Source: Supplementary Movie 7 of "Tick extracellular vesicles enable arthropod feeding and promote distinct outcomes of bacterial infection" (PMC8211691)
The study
The authors purify extracellular vesicles (EVs) from tick cell lines and salivary glands, measure their size and number, and test what they do in tick feeding and in bacterial infection of mice.

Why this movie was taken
It is one of a set of nanoparticle tracking analysis (NTA) recordings. ISE6 cells, a line from Ixodes scapularis embryos, were transfected for 24 h with small interfering RNA against synaptobrevin 2, a SNARE gene, then kept 18 h in EV-free medium. Vesicles were purified from that medium by centrifugation, a 0.22 µm filter and ultracentrifugation, resuspended in PBS and recorded on a NanoSight instrument. No cells are in view. Single greyscale panel: bright spots are light scattered by particles in liquid, with no fluorescent marker described; NTA software sizes particles from their movement. The matching control, scrambled RNA, is a separate movie (6). No clock or scale bar is printed, and the frame interval is not given.

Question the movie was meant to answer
How many vesicles, and of what sizes, are recovered from cells given synaptobrevin 2 siRNA, compared with the scrambled control?

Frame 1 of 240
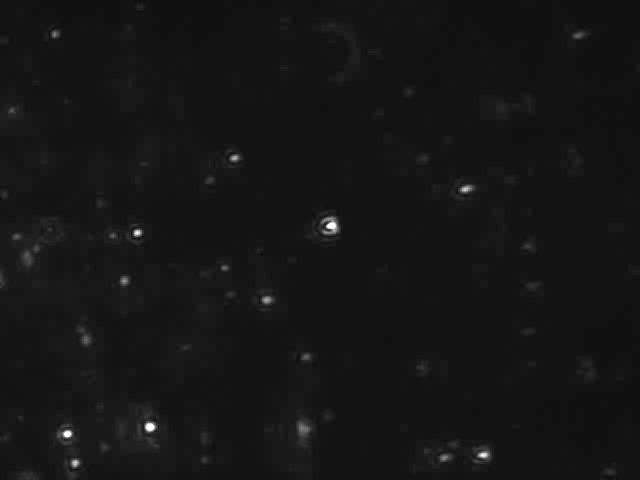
The particles suspended here are what ISE6 tick cells left in their medium over 18 h, after siRNA against synaptobrevin 2. Most are presumably extracellular vesicles, membrane sacs carrying protein and RNA. In animal cells generally, exosomes form as buds inside multivesicular bodies and escape when that compartment fuses with the plasma membrane, while microvesicles pinch directly off the surface. Synaptobrevins are vesicle-side SNAREs that zip together with partners on the target membrane to drive fusion. If tick exosome release uses this one, knockdown should cut the yield; release by budding, a substitute SNARE or leftover protein could sustain it.

Secretion is already over, so the movie will show only the vesicles' Brownian motion, from which size is calculated because smaller particles diffuse faster. At this moment the suspension is sparse but not empty: roughly a dozen strong scatterers lie among a few dozen faint ones, so the treated cells' medium still yielded particles. Scattering rises steeply with size, so the brightest, ringed one near the centre is probably a large vesicle or a clump, although focus and illumination also affect brightness. Scatter cannot separate vesicles from protein aggregates, and without the scrambled control and dilution this count cannot show an effect of knockdown.

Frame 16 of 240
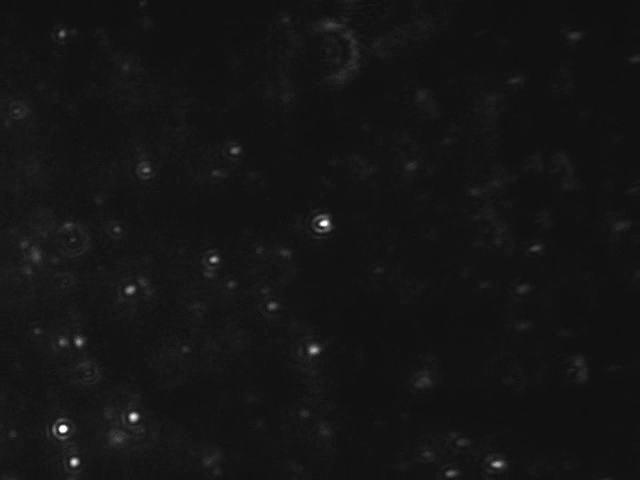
The vesicles are jostled by water molecules, each taking its own random walk: one near the lower left has travelled two to three times as far as the central particle, and neighbours have moved in different directions. That argues against strong common flow. Some of the difference in step length probably reflects size, since drag rises with diameter, but a single displacement is mostly chance, so many steps per particle are needed.

Vesicles also diffuse in depth. One on the left fades while a previously faint one left of centre brightens, and another ringed particle has come into view farther up. This turnover is probably exchange through the illuminated, focused layer, not release or destruction of vesicles, and the number of strong scatterers stays near a dozen.

The central particle falls to about a quarter of its brightness for a single frame midway and is back in the next, having moved very little. Diffusion is no faster in depth than sideways, so it did not leave focus and return in that time. More likely its scattering changed as it turned, or its light did; either way, brightness in one frame is a poor guide to size.

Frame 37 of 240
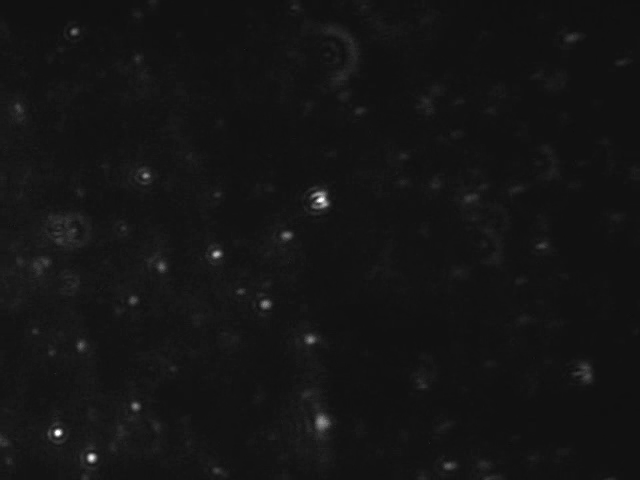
The suspension stays in the same state, and further random steps are reordering which vesicles look mobile. The central particle, slow over the first interval, now climbs fairly steadily and covers several times the distance of one near the lower left; others nearby move up, down or sideways, so a shared current cannot account for it. Over so few steps this reversal shows chance outweighing size, so apparent fast and slow vesicles are not yet small and large ones. A few out-of-focus bodies, including the large ringed one farther up, barely move; they may be large, or stuck to the chamber wall and so useless for sizing.

The central particle dips several times for a frame or two and recovers, but its nearest neighbour just below does not follow, and is close to its brightest at one of those dips. The two are therefore not dimmed by one shared change in illumination. The central outline now looks split, but an unrelated body at the lower right has a similar open-sided shape, so this is probably how the instrument images a particle lying slightly out of focus and not evidence of a clump.

One bright particle slips to the lower edge, but strong scatterers remain near a dozen, giving no sign that vesicles are being lost from the suspension.

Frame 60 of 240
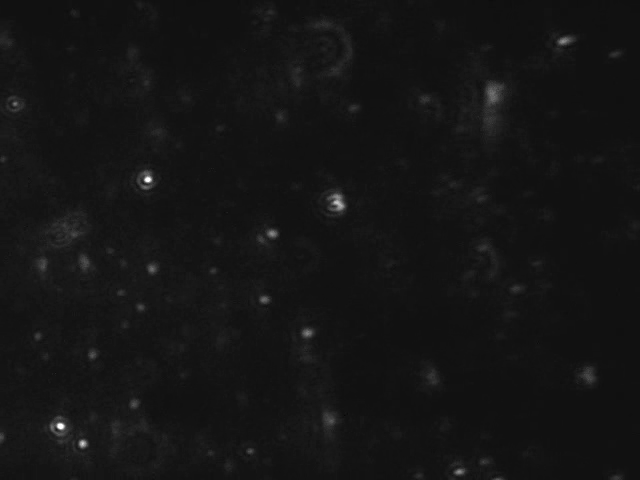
The vesicles keep diffusing at no visible change in abundance, while the brightness of individual particles varies independently. The central particle nearly vanishes three times and returns within a frame or two each time, whereas its neighbour just below keeps its brightness and is near its peak at the last of these dips. A shared fluctuation in illumination would have dimmed both. Tumbling of irregular clumps or light that varies very locally remain possible, while travel in depth is too slow to explain so quick a return. A large streaked body farther up also disappears and returns at the same place, behaving more like an intermittently lit, perhaps stuck, object than a freely diffusing vesicle.

Another particle left of centre fades yet remains traceable almost in place, so fading here does not mean the vesicle broke down. A faint particle approaches a brighter one beside the central particle and lingers there. They may be aggregating, but chance overlap at different depths is at least as likely, and such crowding can confuse tracking. Strong scatterers still number about ten, which says nothing yet about the knockdown.

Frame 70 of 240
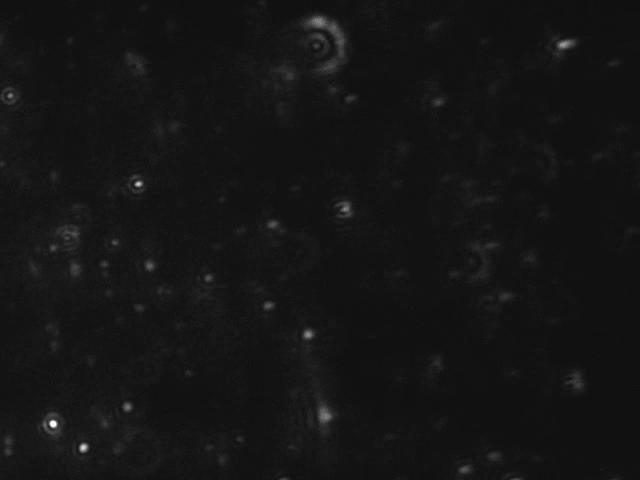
The vesicles continue their random walks: the central particle moves rightward and down while one to its left and one at the lower left drift left, so no shared current is apparent.

Brightness now looks less tied to movement in depth. The bright particle left of centre dims sharply twice and recovers within a frame or two, while shifting only slightly sideways. Brownian motion is the same in all directions, so a small vesicle taking short sideways steps is unlikely to leave and re-enter focus that quickly. Locally varying illumination, or rotation of an irregular particle, is more plausible.

The large ringed body farther up shifts slightly left and its rings sharpen, so I should withdraw the suggestion that it may be stuck; it is probably a large scatterer lying out of focus. The faint companion near the particle beside the central one did not keep a stable position, which weakens the aggregation reading. Vesicle abundance shows no clear change.

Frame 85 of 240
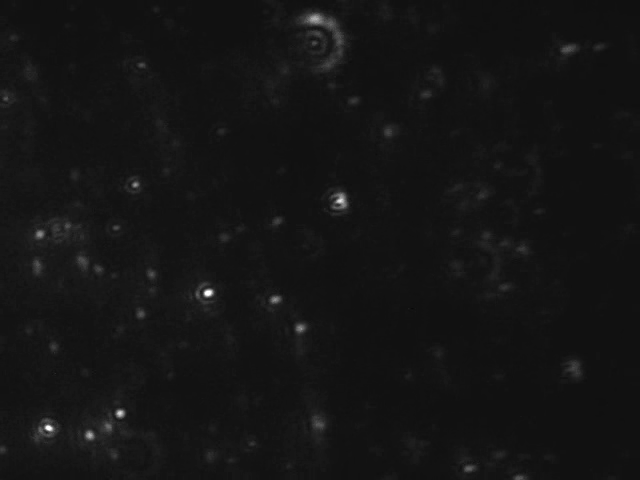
The vesicles go on diffusing independently: the two below and left of the central particle step in opposite sideways directions, and the particle farther left moves mainly down. That last one, faint at the start, brightens with a brief setback, gains clear rings and stays bright. A small vesicle cannot grow this way in buffer, and no cells are present to release a new one. It is probably an existing particle entering better-lit or better-focused liquid, so axial movement still has a role alongside the rapid flicker.

The large ringed body almost vanishes while the central particle stays visible, then returns after only a slight shift. Its small displacement fits the high drag of a large particle, but its rapid recovery fits locally changing illumination better than exchange through depth.

Three particles at the lower left become more crowded without visibly merging, so chance proximity suffices. Strong scatterers remain near a dozen: visibility is changing, with no sign of altered vesicle yield.

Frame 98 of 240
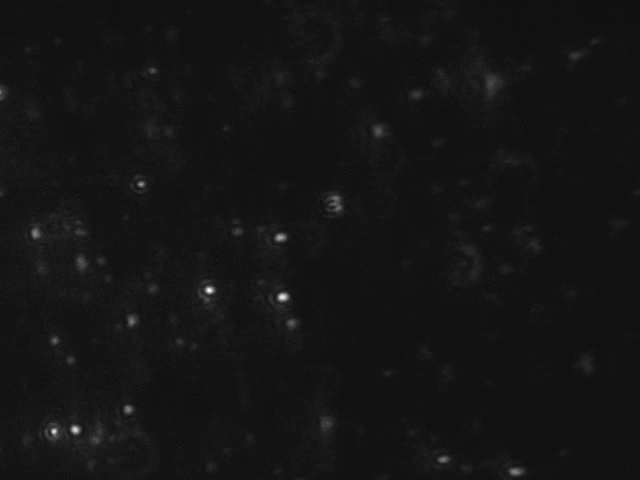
The vesicles still wander independently: one near the lower right drifts left by about four times the central particle's displacement, while a hazier one above it moves right. One directed run is still compatible with chance, so that vesicle need not be unusually small.

The lower-left crowd has loosened. Its right-hand particle moves right, while another moves left toward the ringed neighbour, mostly in one short spell, then stays close but separately resolved. This favours chance encounters over aggregation, although brief weak attraction cannot be excluded.

The large ringed body dims, recovers and nearly vanishes again, while a streaked body to its right flares and fades on a schedule of its own, the two sometimes bright together and sometimes not. The particle left of centre also almost disappears while its close neighbour is near its brightest, then recovers almost in place. Such reversible, unsynchronised changes probably reflect rotation of irregular particles or very local variation in light, not vesicle breakdown. A momentary count would therefore miss vesicles still present, and nothing here suggests that their number has changed.

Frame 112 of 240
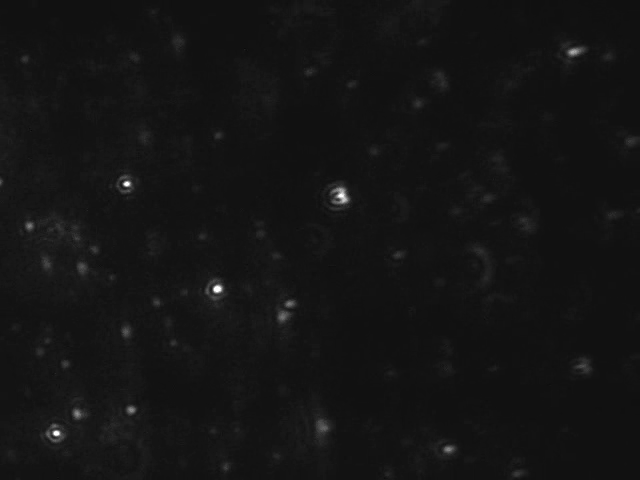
The vesicles continue to diffuse, and two kinds of dimming can now be separated. The particle just below and left of centre fades progressively while drifting down, without recovering, so it is probably leaving the lit or focused layer. Others recover quickly: the ringed particle at upper left alternates several times between faint and bright, which again suggests uneven illumination or rotation.

The bright particle left of centre also dims and recovers. It climbs, then turns back, so its small net displacement hides a longer path, which is why sizing uses many short steps.

The lower-left pair draws closer, then separates as one member moves upward, supporting chance encounter over aggregation. Below centre, another pair halves its spacing as its brighter member fades, yet the two remain resolved, so binding is unproven. Around ten to a dozen strong scatterers remain, giving no sign of vesicle loss, and the knockdown's effect still needs the control.

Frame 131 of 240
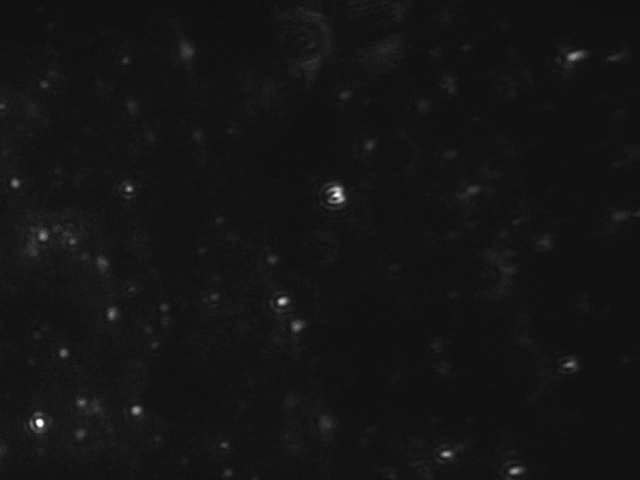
The vesicles keep diffusing, and the pair below centre now bears on the question of binding left open earlier. Its two particles close to roughly half their starting spacing and stay that near for several frames, always as two distinguishable spots, then separate to about twice the starting spacing. The upper one remains the upper one throughout; only their sideways offset reverses. That is what independent vesicles meeting by chance, perhaps at different depths, would do; a brief weak contact remains possible, but not lasting aggregation. At their closest they could be counted as one, so crowding can distort both number and track length.

The lower-left pair has also spread apart, again against stable clumping.

The bright particle left of centre drops to faint four times, the last at the end of the interval; the earlier dips recover within a frame or two almost in place. The upper member of the pair brightens and gains rings one frame before that last dip, so the two changes are not a coordinated exchange. Small vesicles would hardly change depth so quickly, so rotation or very local light is likelier. Around ten strong scatterers remain, with no sign of a change in vesicle abundance.

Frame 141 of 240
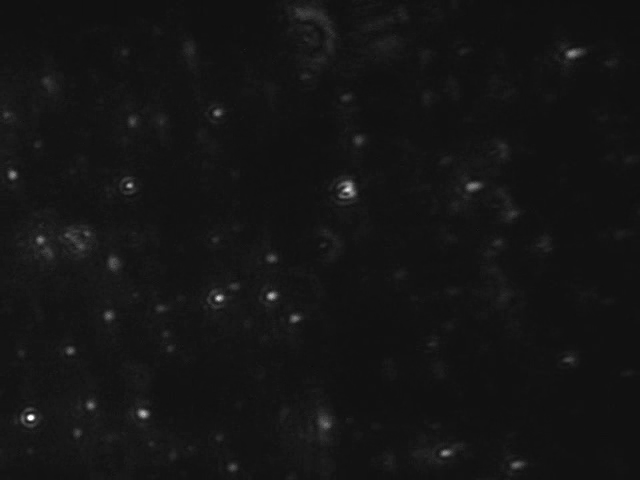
The vesicles keep diffusing independently. The central particle moves right and up, the bright one at the lower left goes left, and its nearest bright neighbour goes right and down, so again no common flow is needed.

The particle left of centre that had turned faint was not lost. It flickers up and down from frame to frame and returns to its peak almost in place, just as the upper member of the recently separated pair nearly vanishes; two frames later both are visible again. Vesicles cannot disintegrate and re-form so fast. Each flickers on its own schedule, which suits rotation of irregular particles or very local variation in light. Such gaps can break one vesicle's track, leaving fewer steps for its size estimate.

A faint particle left of the large ringed body wanders left and up, then suddenly becomes bright and ringed, so it is no new arrival. The pair stays well apart, again against lasting binding. About a dozen strong scatterers remain, so abundance shows no clear change.

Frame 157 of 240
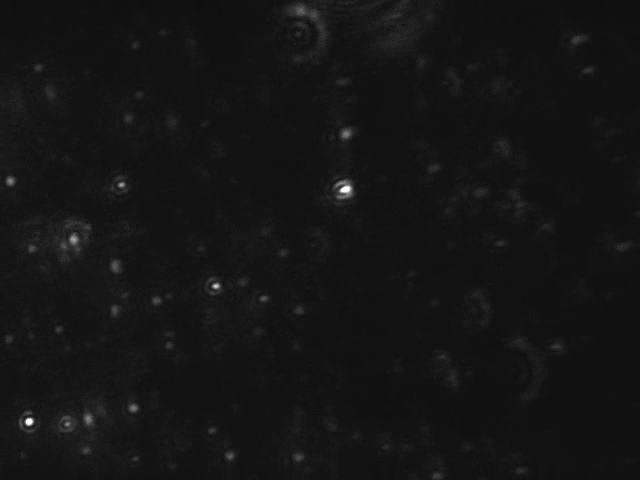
The vesicles keep diffusing, and their fading now shows both patterns described earlier. The ringed particle above the left-of-centre one weakens within a few frames and becomes barely traceable, while a ringed particle appears beside the bright one at the lower left and persists. These probably reflect exchange through the focused layer. The left-of-centre particle instead flares and subsides while shifting only modestly upward, and its upper-left neighbour flickers on a different schedule, as rotation or very local light would produce.

Two broad, faint arcs also develop at the lower right. They are probably particles far from focus. Ring width depends strongly on defocus and is no measure of size; the better reason to think the upper ringed body large is its slow diffusion, with a mean squared step about a third of the typical particle's. The patchy body at far left repeatedly changes pattern and ends with a bright core; a rotating clump or overlapping vesicles could explain this.

Strong scatterers rise briefly to thirteen or more early in the interval, then settle to about nine, close to the usual level, so the fall does not show vesicle loss.

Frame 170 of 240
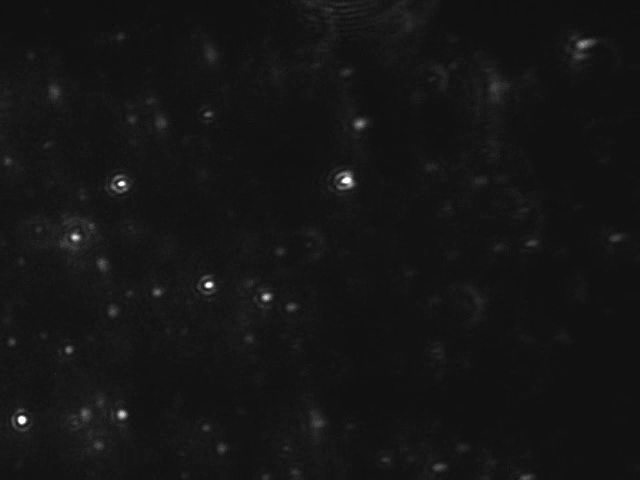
The vesicles keep diffusing, and nine to a dozen strong scatterers stand out, within the usual range, so visibility varies while the population stays. The particle just right of the left-of-centre one was faint, then gains rings and brightens, but drops back for single frames several times while barely moving sideways. It was already present, so it adds nothing to the yield; the slow gain may be approach to focus, and the single-frame drops are too quick for that.

Their ringed upper-left neighbour weakens almost to nothing and returns nearly in place, while the central particle dims only late and briefly, again out of step. One broad arc at the lower right also vanishes, returns faintly and fades, so defocus alone cannot explain its visibility.

The ringed particle beside the bright one at the lower left weakens but flickers back late in the interval with its rings still visible, so it has dimmed without leaving. A small particle above them moves down and right more than twice as far as the central one; that could reflect smaller size, but chance suffices over so few steps.

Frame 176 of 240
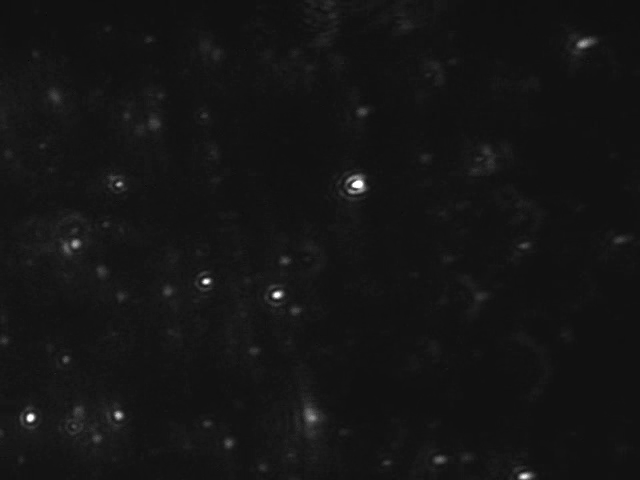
The vesicles keep diffusing without a shared current: the central particle and the one right of the left-of-centre particle both move right by similar amounts, while the left-of-centre particle shifts slightly up and left and the particle above the central one climbs. Similar steps by two of them are not evidence of similar size.

The light scattered by each vesicle still fluctuates. The left-of-centre particle and its upper-left neighbour both dim at once and partly recover midway, but only the former ends bright. The particle to their right and the central one stay prominent throughout, so the whole field is not dimming; over so few frames this match between two distant particles could be coincidence, and it does not decide between local light and rotation.

At the far left, the patchy body's core ends lower than the surrounding rings, with a second spot beside it. That modestly favours overlapping vesicles at different depths over one rotating clump. About ten strong scatterers remain, so nothing suggests loss.

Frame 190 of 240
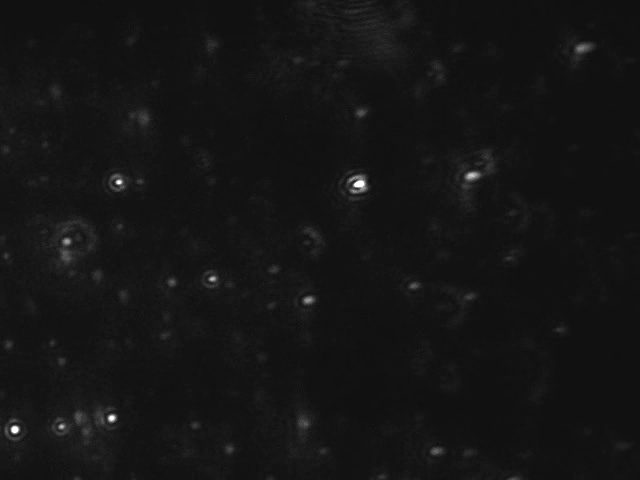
The vesicles keep diffusing, and a faded one can easily be mistaken for its neighbour. The prominent particle right of the left-of-centre one dims, briefly recovers and ends faint after a small step left and down. A formerly faint neighbour wanders right and up and becomes the bright one, so no vesicle made the apparent rightward jump, and the earlier particle did not stay as stably near focus as I suggested. Linking the wrong pair would exaggerate a step and underestimate vesicle size.

Midway the central and left-of-centre particles dim together for a single frame and recover almost in place, while the leftmost at the lower left stays bright. With so many particles flickering independently, an occasional match is expected, so this one does not show shared illumination. At the far left, two spots separate, then draw closer as their alignment changes, favouring overlapping particles over a rigid clump.

All three lower-left particles drift left, but others move right, so chance or slight local drift suffices. The brightest scatterers fall to about four in that one frame, then return to about ten, so vesicles were hidden rather than lost.

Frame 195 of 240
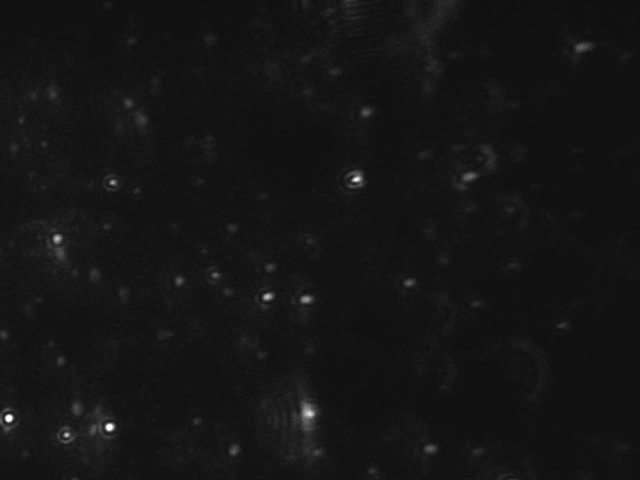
The vesicles keep diffusing, and the particle that faded beside its newly bright right-hand neighbour has now returned. It peaks as that neighbour dims, the two abruptly swap, and both end visible, having moved very little. This supports my reading that no vesicle jumped between them. These two are the pair that met below the centre and parted earlier, now well separated. Each dips and recovers within a frame or two on its own schedule, and the apparent swap is where the two schedules happen to cross; software could still misread it as a long step.

The lower-left trio no longer drifts left together: one moves left and up, another right and down, the third mainly down, so the earlier shared drift was probably chance. At the far left, the core moves away from the rings' centre as they fade, further favouring overlapping particles over a rigid clump.

Near the bottom, a faint body progressively brightens into a streak with fringes. It was already present, so it adds nothing to the yield; it may be a large scatterer entering stronger light. Strong scatterers remain near eight to ten.

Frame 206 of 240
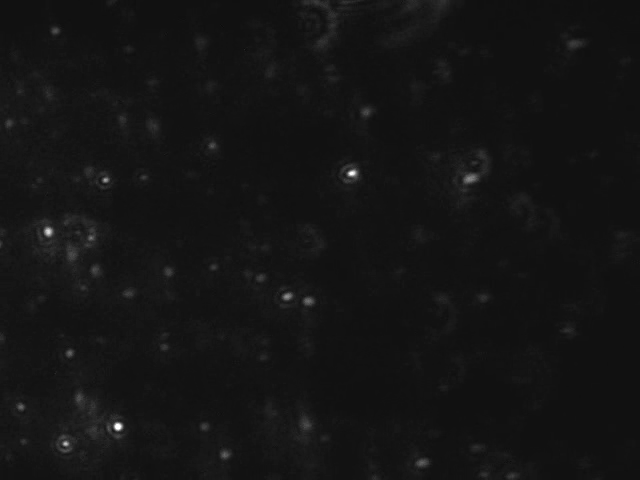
The vesicles keep diffusing without a common flow: the left-of-centre particle moves fairly steadily right, roughly halving its distance to its right-hand neighbour, while the central one drifts left and up. The pair, the same two that met and parted earlier, stay resolved, so this is a second approach, not evidence of binding.

At the far left, the bright core now has its own rings and lies clear of a second, patchy ringed body to its right. This strongly supports overlapping particles over a rigid clump.

The leftmost lower-left particle fades progressively over about ten frames as it moves right and up; so gradual a loss probably means it is leaving focus or good light. The streaked body near the bottom instead fades abruptly in place, then only partly recovers, which is too quick for travel through depth. A ringed particle that flares above and left of the central one arises where a faint patch already lay, so it need not be new. About eight or nine strong scatterers remain, giving no sign of vesicle loss.

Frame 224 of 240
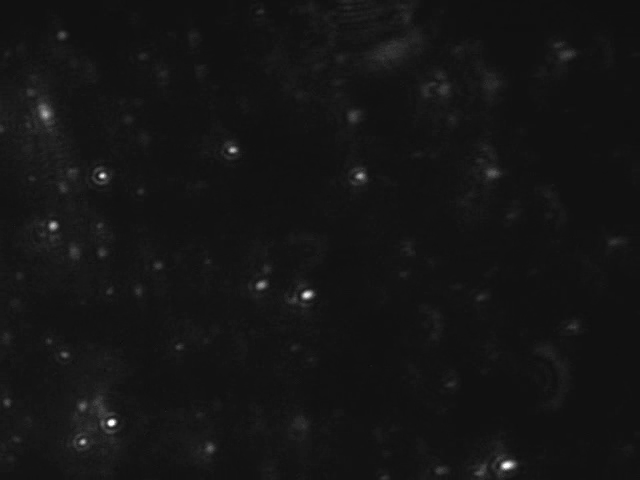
The vesicles keep diffusing independently. The ringed particle up and left of the central one drifts right, mostly late, by nearly twice the central particle's displacement, while the bright one at the lower left drifts left. That one's ringed left-hand neighbour moves right, mostly in the second half, nearly halving their gap without touching. The left-of-centre pair first spreads a little and then ends closer; its members trade prominence repeatedly and stay resolved until the left one almost disappears in the final frame, so neither encounter shows binding.

The central particle almost vanishes for one frame and is bright in the next, nearly in place, while the particle just above it stays visible. So brief a loss excludes travel in depth; rotation, or light that varies very locally, remains possible.

The ringed particle up and left of the central one flickers in the same way. An elongated body at upper left instead brightens gradually, probably by coming into better focus or light. Both were already faintly present, so they add nothing to the yield. About nine or ten strong scatterers remain, and the knockdown comparison is still open.

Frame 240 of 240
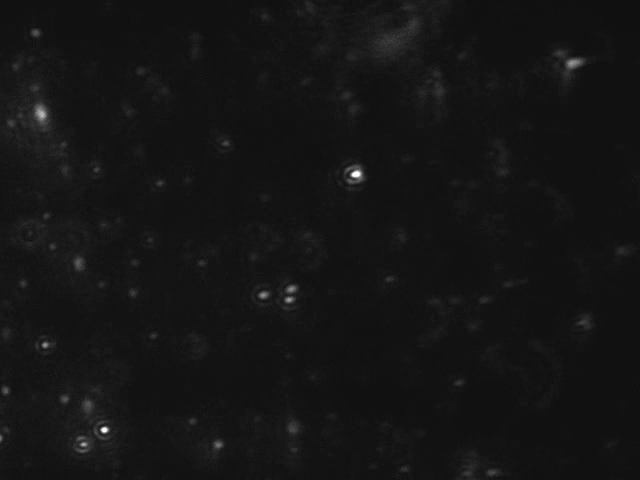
The vesicles keep diffusing to the end. One above the lower-left ringed pair moves steadily left, about four times the central particle's net shift, but the central one first goes down and then back up, so its small displacement hides a longer path.

The faint companion beside the right-hand bright particle is not a new one: it is the left-hand member of the left-of-centre pair, which had dimmed just before and now recovers. The two stay close, still resolved, and turn from side by side to nearly stacked, ending similarly bright. Because they met and separated once before, they are not a pre-formed doublet. Their relative steps stay large for bound particles, so chance proximity suffices, although new contact cannot be excluded before the recording ends. The lower-left ringed pair also draws closer without merging.

The ringed particle up and left of the central one fades quickly and stays faint, so its earlier visibility was brief.

About nine strong scatterers remain, within the range seen throughout. The treated cells' preparation therefore contains a persistent particle population, but whether knockdown lowered yield or changed size needs track-based sizing, dilution and the scrambled control.

